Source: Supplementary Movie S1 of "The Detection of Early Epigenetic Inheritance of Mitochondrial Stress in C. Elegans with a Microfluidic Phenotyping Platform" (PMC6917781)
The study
The authors build a PDMS-on-glass microfluidic chip to culture C. elegans mothers from the L4 larval stage to adulthood, then trap and image their embryos and L1 progeny. They use it with an hsp-6::gfp mitochondrial stress reporter strain and the drug doxycycline.

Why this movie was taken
It documents the worm-loading step. It is a real-time video, apparently brightfield, with no fluorescence shown; strain and drug treatment are not stated for this clip. An L4 larva in S-medium is loaded from the media outlet, with flow directed towards the media inlet. The dark outlines are channel walls: a winding serpentine with small embryo traps and incubators between its turns, then a branching channel leading to a row of narrow constriction filters (24 µm wide) at the entrance of the worm culture chamber. The first and last frames show different parts of the lane, so the field of view shifts. Specks and blurred spots lie across the field. Scale bar 0.5 mm; frame interval not stated.

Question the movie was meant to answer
How does a single L4 larva behave and move in the channels during loading?

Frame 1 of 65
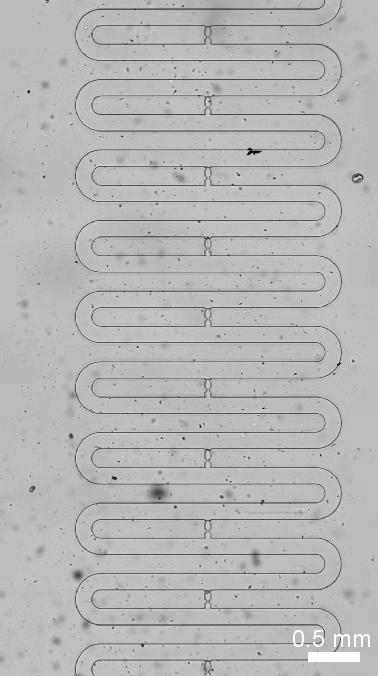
The system is a single C. elegans L4 larva, the last larval stage before adulthood, and the fluid-filled lane that will carry it to its culture chamber. An L4 is typically about 0.6 mm long and a few tens of micrometres wide, a pressurised tube in a flexible cuticle. Four quadrants of body-wall muscle, driven by alternating dorsal and ventral motor neurons, bend it into waves; in liquid, worms usually thrash rapidly and gain little distance. The serpentine is roughly 0.15 mm wide by the scale bar, so the larva should have room to bend but not to stretch out across it. The small traps between the turns are sized for its future embryos. The 24 µm filters guarding the chamber are probably narrower than its relaxed body, so entry would require squeezing. The experiment asks how far the larva's transport depends on flow from the media outlet and how far on its own muscles.

For now, no larva can be identified with confidence. A faint streak along one lower lane could be a fast-moving, blurred body or merely fluid or debris, and the scattered specks are far too small to be an L4. The lane appears unobstructed, and no embryos can be made out in the traps, as expected before a mother has matured.

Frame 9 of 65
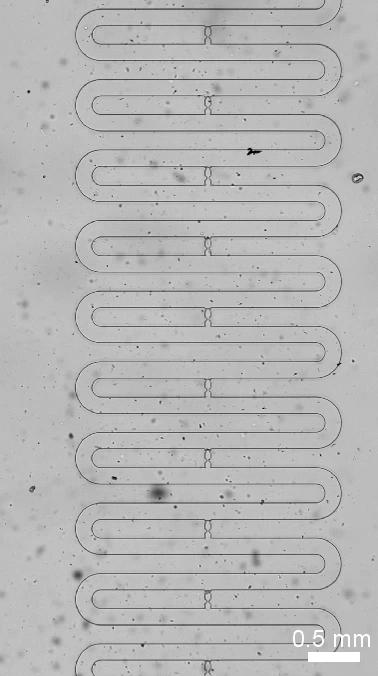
The larva still cannot be identified in this stretch of the serpentine. The only change is in the lower lane, where the faint streak fades out within the first few frames and leaves clear fluid. Its length, about 0.7 mm, is not far from that of an L4. However, it is much fainter than a larva's body should appear, and no bending body can be followed into a neighbouring turn. It may have been a larva swept through and smeared by its speed, a passing ripple in the fluid, or a leftover video artefact; the frames cannot separate these.

If it was the larva, the flow probably carried it, because swimming strokes alone would be unlikely to take it out of sight so quickly. The specks all stay in place, so they are probably stuck to surfaces or lie outside the lane, and they cannot show whether the medium is flowing. The traps still hold no visible embryos.

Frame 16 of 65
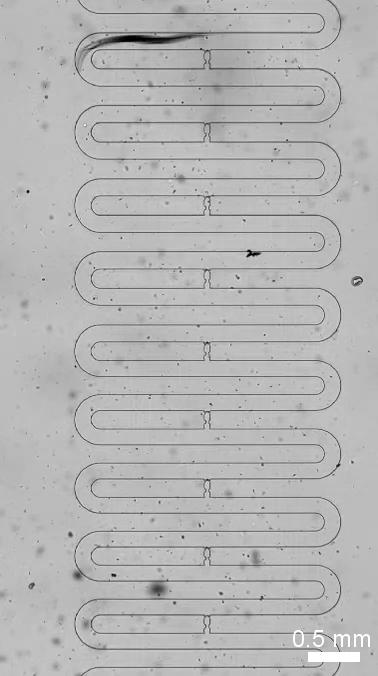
The L4 larva has arrived, and the medium is probably carrying it much faster than it could swim. The lane holding it was visible and empty one frame earlier, so it really entered; the field shift did not simply uncover it. Having come in from beyond the upper edge, it would have covered close to 2 mm, more than one and a half body lengths, in one frame step.

Its dark core, roughly 0.7 to 0.8 mm long and under 0.07 mm wide, is probably the trunk, where a fat- and granule-filled intestine absorbs and scatters light. Fainter ends lengthen the streak to about 1.5 mm; they are probably its paler head and tail drawn out by motion blur, so the animal is somewhat over 1 mm, long for an L4. The body runs lengthwise into the turn, as expected for a flexible animal drawn along by flow. The slight curve and fanned outlines in the bend could be muscle-driven undulation or passive bending; one frame cannot decide.

This weakens the earlier suggestion that the lower streak was the larva, since the clear animal comes from the opposite side.

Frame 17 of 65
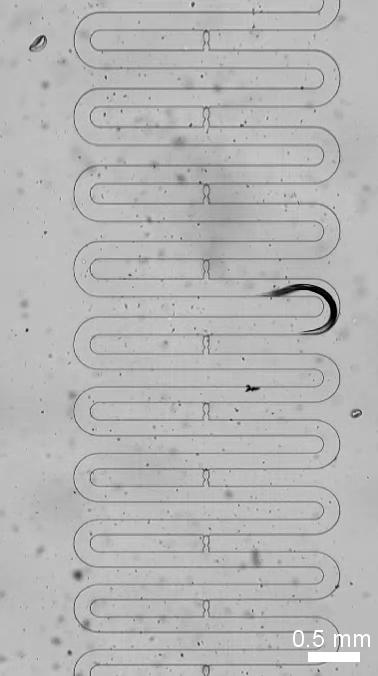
The flow is probably carrying the larva through the serpentine with little need for swimming. The stuck debris and the walls shift together by about two repeats of the serpentine, so the chip has been moved under the lens; measured against it, the larva has gone about three passes further along the lane, some 8 to 8.5 mm if this is the same animal. That is about seven of its own lengths in one frame step, in real-time footage. C. elegans about 0.9 mm long swims at only about 0.12 mm per second in open liquid (PMC2430527), so muscle power alone is an unlikely cause.

The larva folds around the U-turn, keeping near the outer wall through the bend. Its pressurised body and flexible cuticle can bend tightly without blocking the lane. This curve matches the turn, so it need not be an active stroke. Its body, about 1.1 mm long and 0.07 mm wide at the trunk, is larger than expected for a typical L4; motion blur can lengthen the ends but hardly explains the girth. Blur also hides head and tail. It has not lodged in any embryo trap.

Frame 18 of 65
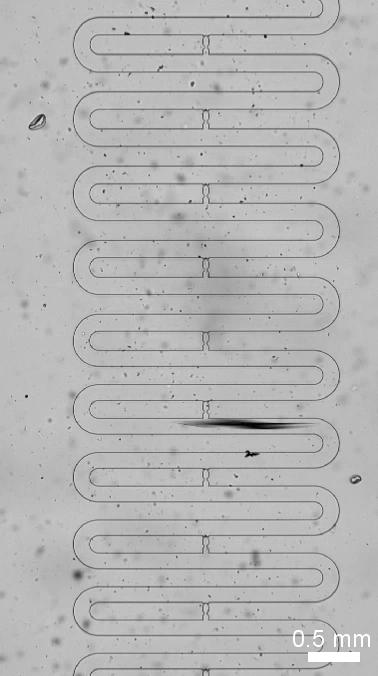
The medium is still probably doing most of the transport, and the larva's body has unfolded as it left the bend. Measured against the stuck debris, the chip has shifted by about one serpentine repeat, while the larva has gone from that U-turn back across the lane, around the opposite bend and into the next straight. If it kept the same direction, that is about 4 to 4.5 mm, some four body lengths. This is less than in the previous step but still far beyond what swimming would give.

The change from hairpin to nearly straight supports the idea that the channel walls and flow set most of its shape, with the elastic cuticle and internal pressure helping it straighten. A shallow wave remains in the body, perhaps a muscle stroke, but the motion blur prevents a firm reading. The larva is passing an embryo trap without lodging in it, as its body is probably too large to slip into the narrow opening.

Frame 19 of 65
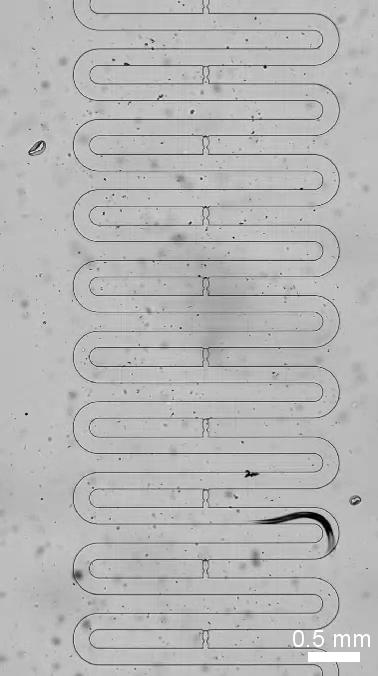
The medium is still probably carrying the larva, and it has moved one more serpentine repeat in the same direction. Measured against the stuck debris, it has finished its lane, rounded the near bend, crossed back, rounded the opposite bend and reached the next bend on the original side. That is roughly 6 mm, about five body lengths, though the frames do not show the path between. Steady progress one way past every trap fits pressure-driven flow, and wandering strokes would be unlikely to produce it.

The body is now a lopsided S. Its leading part follows the U-turn, as the walls and flow would make it, but its trailing part slants across the straight lane toward the inner wall, a curve the channel does not impose. This is the best hint so far of a body-wall muscle wave, perhaps the larva thrashing while it is carried, although shear bending a flexible body could also do it. The tapered trailing end could be the tail, but blur still hides which end leads.

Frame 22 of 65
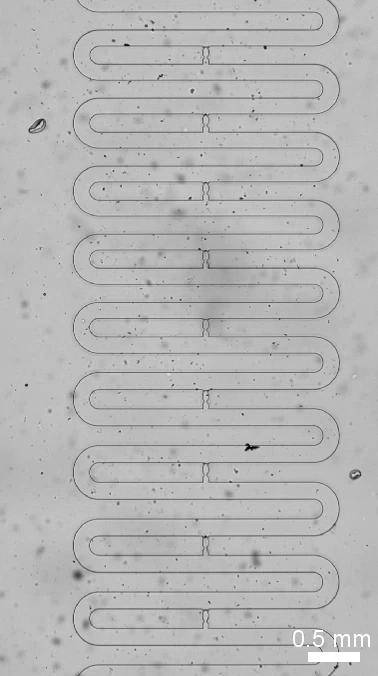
The medium probably carries the larva out of view at an unchanged pace. It first advances exactly one more serpentine repeat to the next bend on the same side, about 5 mm or four to five body lengths in one frame step, close to the previous step. One step later that bend is empty, and the larva has most likely gone on beyond the lower edge as the chip begins to shift. Steady speed past every trap fits pumped flow better than bouts of swimming.

In its last visible position the body is a simple C matching the U-turn. The opposing curve in its trailing part has gone, so it was transient. A muscle stroke could have relaxed, but flow and walls could also have realigned a passive body.

A faint streak lingers in a lane the larva must just have crossed. It resembles the opening streak, which may therefore have been a residual video trace of an animal after all. The empty lanes show no wedged larva or visible embryos.

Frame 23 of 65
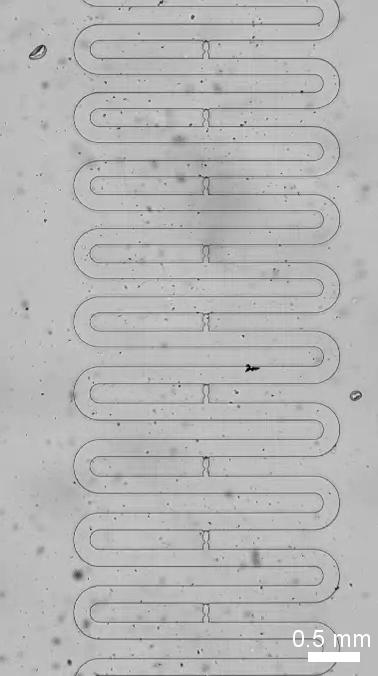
The larva is still out of sight, most likely carried on down the serpentine ahead of the view. The chip has been moved by just over one serpentine repeat, about 0.75 mm measured on the stuck debris, in the direction that uncovers the channel where the larva was heading. The newly exposed turn contains only specks far too small to be an L4, so the animal has not stopped just beyond the old edge. At its earlier pace of about one repeat per frame step, it would probably stay ahead of a view shifting at this rate, so its absence fits continued transport by the medium without showing it.

None of the lanes or traps still in view holds a wedged body, so the larva has not lodged in this stretch. With no animal visible, this step says nothing about whether its muscles are active.

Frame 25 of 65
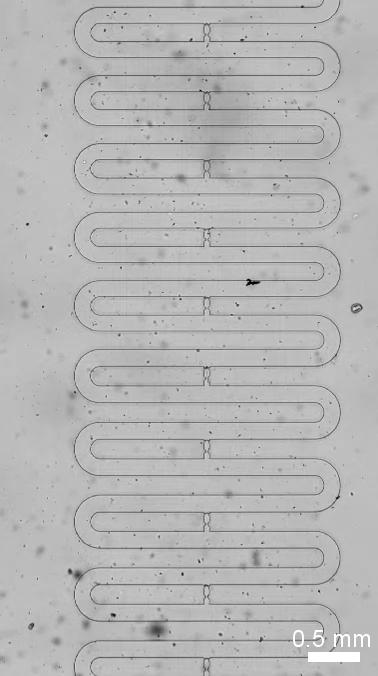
The larva is still out of view, so neither its transport nor its muscle activity can be read directly here. Most likely the medium has carried it further down the serpentine. The chip has been moved another 0.8 mm or so, just over one serpentine repeat in two frame steps, while the larva earlier covered about one repeat per step. At that pace it would still be ahead of the view, so its absence is expected.

The newly exposed turns hold no worm-length body; the round, out-of-focus patch there is only about 0.2 mm across and is probably debris. The larva has therefore not stopped in this stretch, and no trap or bend holds a lodged animal. That fits a wide lane that lets an L4 pass freely, but the empty channel cannot show whether flow is still running or whether the larva is now swimming.

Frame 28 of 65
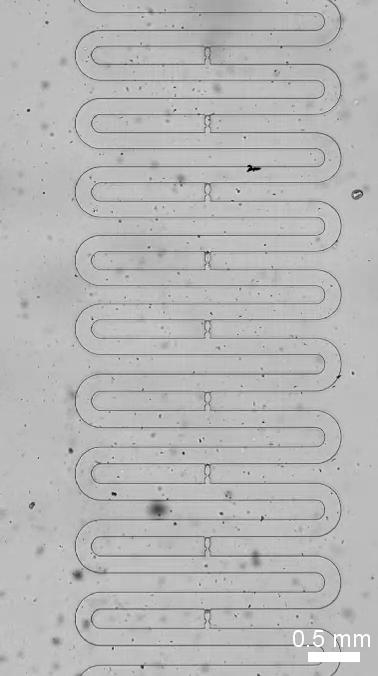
The larva remains out of view, and the medium has most likely carried it further toward the media inlet. The chip moves about 1.1 mm under the lens, under two serpentine repeats in three frame steps, so a larva still covering about one repeat per step would stay ahead of the view. Its continued absence fits flow-driven transport but cannot prove it. The newly exposed turns and traps hold no lodged L4, so there is no sign that it stopped here or swam back.

Two objects could be mistaken for worm material. The dark, jagged one is only about 0.13 mm long and keeps its shape and place against the walls, so it is probably debris. The oval lies outside the lane and, at about 0.1 mm, is roughly twice the usual length of a C. elegans egg, so it is unlikely to be an embryo. Muscle activity remains unreadable.

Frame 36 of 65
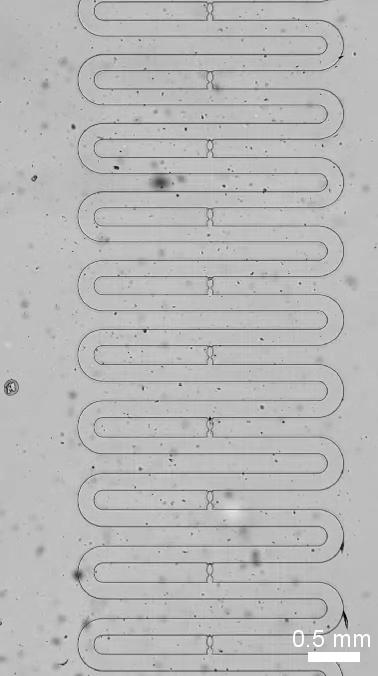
The larva is still out of view, most likely carried further ahead by the medium. The chip slides about 3.1 mm under the lens, between four and five serpentine repeats in eight frame steps. That is slower than the larva's earlier pace of about one repeat per step, so at that pace it would be pulling further ahead. The view has now crossed many turns without meeting it, which argues against it having lodged or stopped soon after leaving view, though its present speed and swimming are unknown.

The slender dark marks along the outer wall of two newly exposed bends could suggest a worm, but each is under 0.2 mm long, far too short for an L4. They shift with the walls as the chip moves, so they are probably debris or wall defects. The round, textured body beside the serpentine is outside the lane and, at over 0.1 mm, too large for an embryo.

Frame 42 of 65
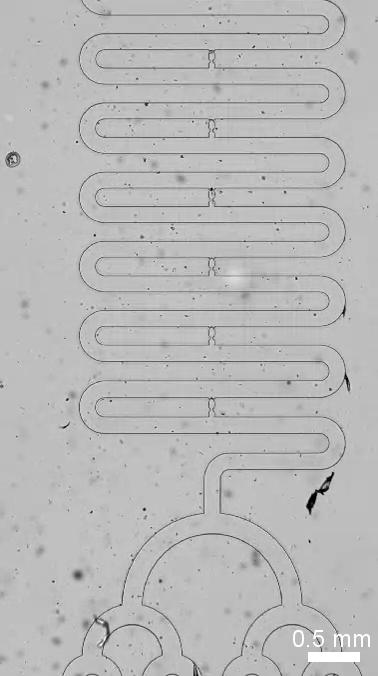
The larva has most likely been carried through the rest of the serpentine into the branches leading to the culture chamber. The chip slides about 2.2 mm, just over three serpentine repeats in six frame steps, exposing the last turns; neither they nor the single outlet channel holds a lodged L4. Here the anatomy of the path changes: one lane divides repeatedly into channels of similar width, so the same flow is shared over a larger total cross-section. The medium should slow at each split, so the larva probably decelerates and its own strokes could matter more. It does not seem to have stopped: streaked flecks show inside the right-hand branches in one frame and are gone in the next, as drifting particles would be.

In the last frame a slender, tapered dark tip appears against the outer wall of one of the inner branches, cut off by the edge of the view after about 0.1 mm. It could be one end of the larva.

A bent, pale-centred object lies across one left-hand branch. It is roughly 0.35 mm long along its curve, too short for a fully extended L4, and keeps its shape and place against the walls over the two frames showing it. It is more likely debris, though a folded, motionless animal cannot be excluded.

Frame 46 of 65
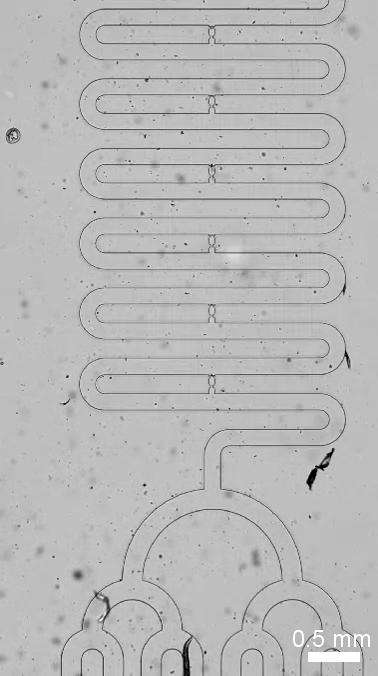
The larva is back in view and moving sideways while making almost no headway. Its tapered end, probably the tail, sits near the outer wall of one of the inner branches; within two frame steps the dark body just behind it swings about 0.12 mm across the branch to the inner wall, and the tip begins to bend back toward the outer wall. The chip slides only about 0.2 mm, nearly pausing midway, and measured against the walls the tip stays within about 0.05 mm. A fibre stuck to the chip could not swing like this. Either body-wall muscle is bending the animal, or the medium is pushing the upstream end of a flexible body from wall to wall; the part in view, about 0.4 mm and cut off by the edge, cannot decide.

After millimetres per step in the serpentine, this near-standstill is a clear change. The flow has probably slowed where the lane divides, or the larva is held by something further downstream, out of view.

The bent, pale-centred object keeps its shape and place for five frames, and one end crosses the channel wall. A larva inside the lane could not lie like that, so it is now much more likely debris on the chip.

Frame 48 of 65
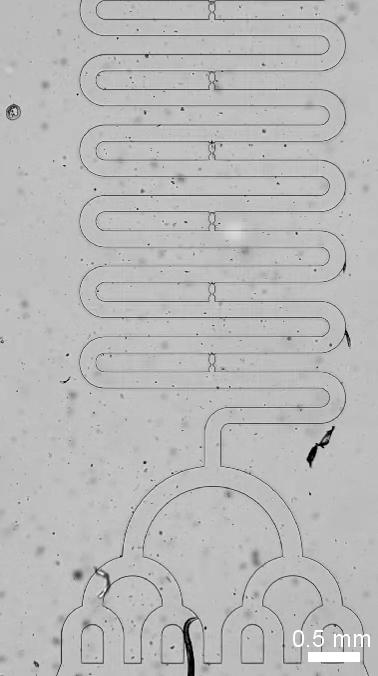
The larva holds its place in the branch while its tail end curls into a hook. The tapered tip bends over toward the outer wall, and the trunk, pressed to the inner wall at the bend, slants away from it further down. Its trunk is about 0.07 mm across and at least 0.6 mm of it is now in view, still cut off by the edge. The growing hook is either a local muscle bend or the medium folding a slim tail downstream; the even, dark trunk is the intestine of a living worm rather than a fibre, since its shape keeps changing from frame to frame.

The chip slides only about 0.2 mm, and the newly exposed path shows the branches ending and opening into a broader shared space, probably the approach to the filters. A streaked fleck in the branch just upstream appears in the last frame only, so the medium is probably still moving past the larva. If so, the larva is resisting it, perhaps by bracing its bent body between the branch walls.

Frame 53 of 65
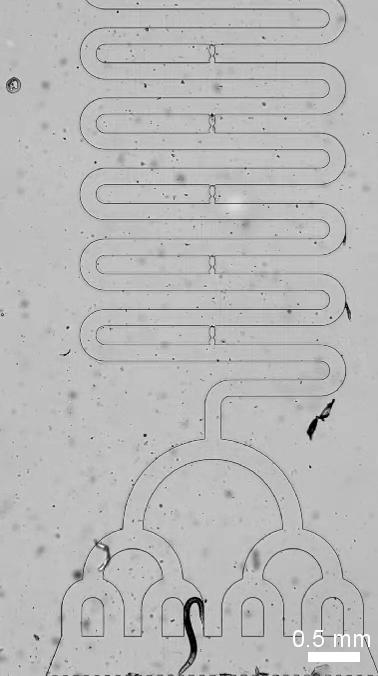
The larva is bending its free front part from side to side while its hooked rear keeps it in the branch. First its trunk swings about 0.07 mm one way, then it swings back and the front end curves to the opposite side, making an S. Debris would not reverse its bending like this; alternating dorsal and ventral body-wall muscle contraction is the simplest explanation, though uneven flow could add to it. The front end has a pale stretch ahead of the dark intestine, as the pharynx region does, so the head is leading.

The hook deepens meanwhile, until the tail lies folded back alongside the trunk and the bend touches both walls of a branch about 0.18 mm wide. The larva advances less than 0.1 mm against the walls, versus millimetres per step earlier. Slower flow across the branches is one reason, but a fleck that crosses the open space within a single frame shows the medium has not stopped, so the folded tail is probably also bracing the animal against the walls.

The head points toward a dashed boundary, probably the filters, without having entered one. At about 1.2 mm along its curve, the worm is long for an L4, perhaps nearing adulthood.

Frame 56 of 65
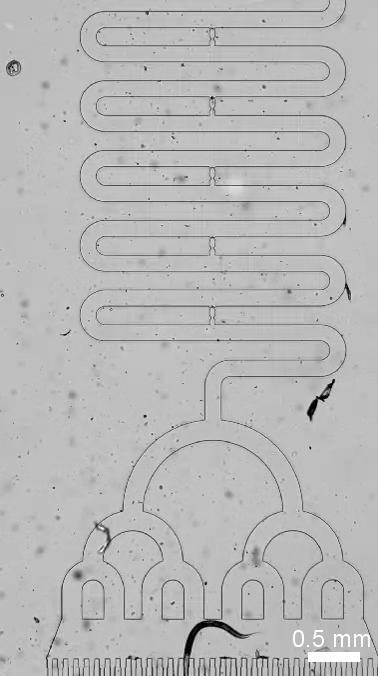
The larva has pushed its head into a filter, and its rear has come free of the branch. The head meets the filter mouths first, then slides in between two posts until at least 0.17 mm of it, past the funnel-shaped mouth and into the narrow part, lies inside one gap. The bend barely moves at first, then slides about 0.4 mm toward the filters, mostly in the last step, as the folded tail unfolds and swings sideways, leaving the body arched across the open space. Losing its hold on the branch walls probably let the medium carry it forward; muscle bending may have helped, but flow sweeping the loose part while the head is held could do the same.

The pale front end, where the pharynx lies ahead of the dark intestine, is the part in the gap, and the free end tapers to a fine point as a hermaphrodite's whip-like tail does, so it is entering head first. The head is the slimmest way in: the mid-body, about 0.07 mm wide, is several times wider than a 24 µm gap, so going further would require the flexible cuticle to deform strongly. Almost all of the animal is still outside, and it has not reached the chamber.

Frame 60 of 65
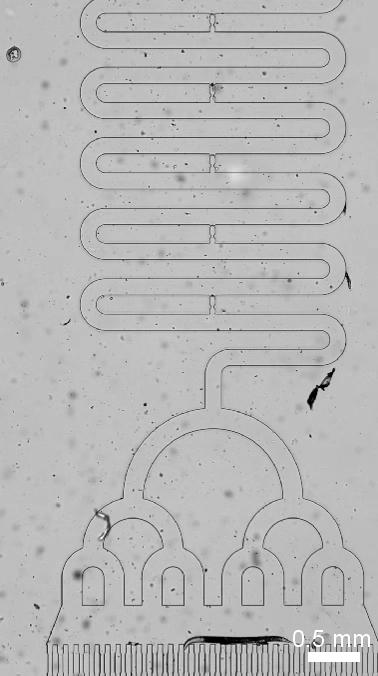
The larva's head comes back out of the filter, and the whole animal drops flat across the row of filter mouths. Within one frame step the arch collapses and the 0.17 mm or more of head that was inside the gap is withdrawn, leaving only its tip at the same mouth. Medium draining through the gaps should push the head in, so backing out by a muscle-driven reversal is a likely cause; the swinging body levering the head out, or a pause in the flow, could also do it. One step cannot decide. The loose body was probably swept down by medium entering the neighbouring gaps.

From then on the trunk keeps its place against the row, but the tail does not: its tip points away from the filters at first, straightens, then bends toward them. This small flick suggests that the muscles still work while pressure holds the trunk broadside, though flow could also stir so slim a tail.

Nearly the whole animal, at least 1.05 mm of it in view, remains outside, so entry into the chamber has not occurred. That length is closer to a young adult than a typical L4. With flow pushing along its whole length rather than at its head, it probably must reorient before it can squeeze through.

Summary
The medium carries a flexible, muscular worm through a lane wide enough for it to bend, towards filters narrower than its body. No interval is given, so times are frame numbers. No larva is identifiable in frames 1–15. It appears at frame 16 and advances millimetres, roughly two to seven body lengths, per frame step through frame 20, past every trap, folding at U-turns and straightening between them; it is gone by frame 21. The chip then slides past empty turns. A worm of the same trunk width, presumably the same one, comes into view in a branch at frames 42–43, nearly stationary but swinging sideways. Its tail folds into a hook across the branch while its front part bends both ways (frames 48–53), which suggests body-wall muscle contraction. By frame 56 it has slid free and its head is at least 0.17 mm inside a filter. By frame 57 the head is out again and the body lies broadside across the filter mouths, where it stays to frame 65 with only its tail end, and slightly its head, still moving. It never reached the chamber.

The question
The movie answers it partly. Transport is the clearer part: in frames 16–20 the worm travels one way about 4 to 8 mm per step, too fast for swimming in real-time footage (about 0.12 mm per second in open liquid, PMC2430527), so flow is the likely driver. It neither lodges nor turns back in the serpentine. Behaviour is less clear there, because motion blur hides strokes; frame 19 gives a hint of an active bend. In the branches and at the filters the worm bends from side to side (frames 48–53), enters a filter head first (frames 55–56) and withdraws (frame 57). Frames 21–41 lack an identifiable animal. Flow is never measured, though flecks that cross the branches within single frames show that the medium keeps moving there. The clip ends at the onset of the chamber.

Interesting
First, the worm is about 1.15 to 1.2 mm long, with a trunk 0.07 mm wide. That trunk width is the same in the lane and at the filters, so one animal is likely. L4s and young adults are usually 35 to 42 µm wide (PMC9910635), so this one may be older than stated. However, worms of similar width in the study's next movie, described as L4 larvae, also squeeze head first through these filters. I am fairly sure of the size and unsure of the stage. Vulval and gonad morphology at higher magnification would settle it.

Second, the worm almost stops in the branch while flecks still move past. Its folded tail spans the branch, so it may brace against the walls; slower flow after the splits could also explain it. My confidence is low. Tracking beads beside the worm, with paralysed or *unc-54* muscle-myosin mutants as passive controls, would separate the two.

Third, the head goes in and comes out again. A touch-triggered reversal, leverage from the swinging body or a change in flow could each do it. A reversal seems plausible, but one frame step is thin evidence. Faster imaging with a recorded pressure trace, and touch-insensitive *mec-4* mutants, would test this. Afterwards the trunk is probably pinned by pressure, since the tail still flicks; stopping the flow should free it.

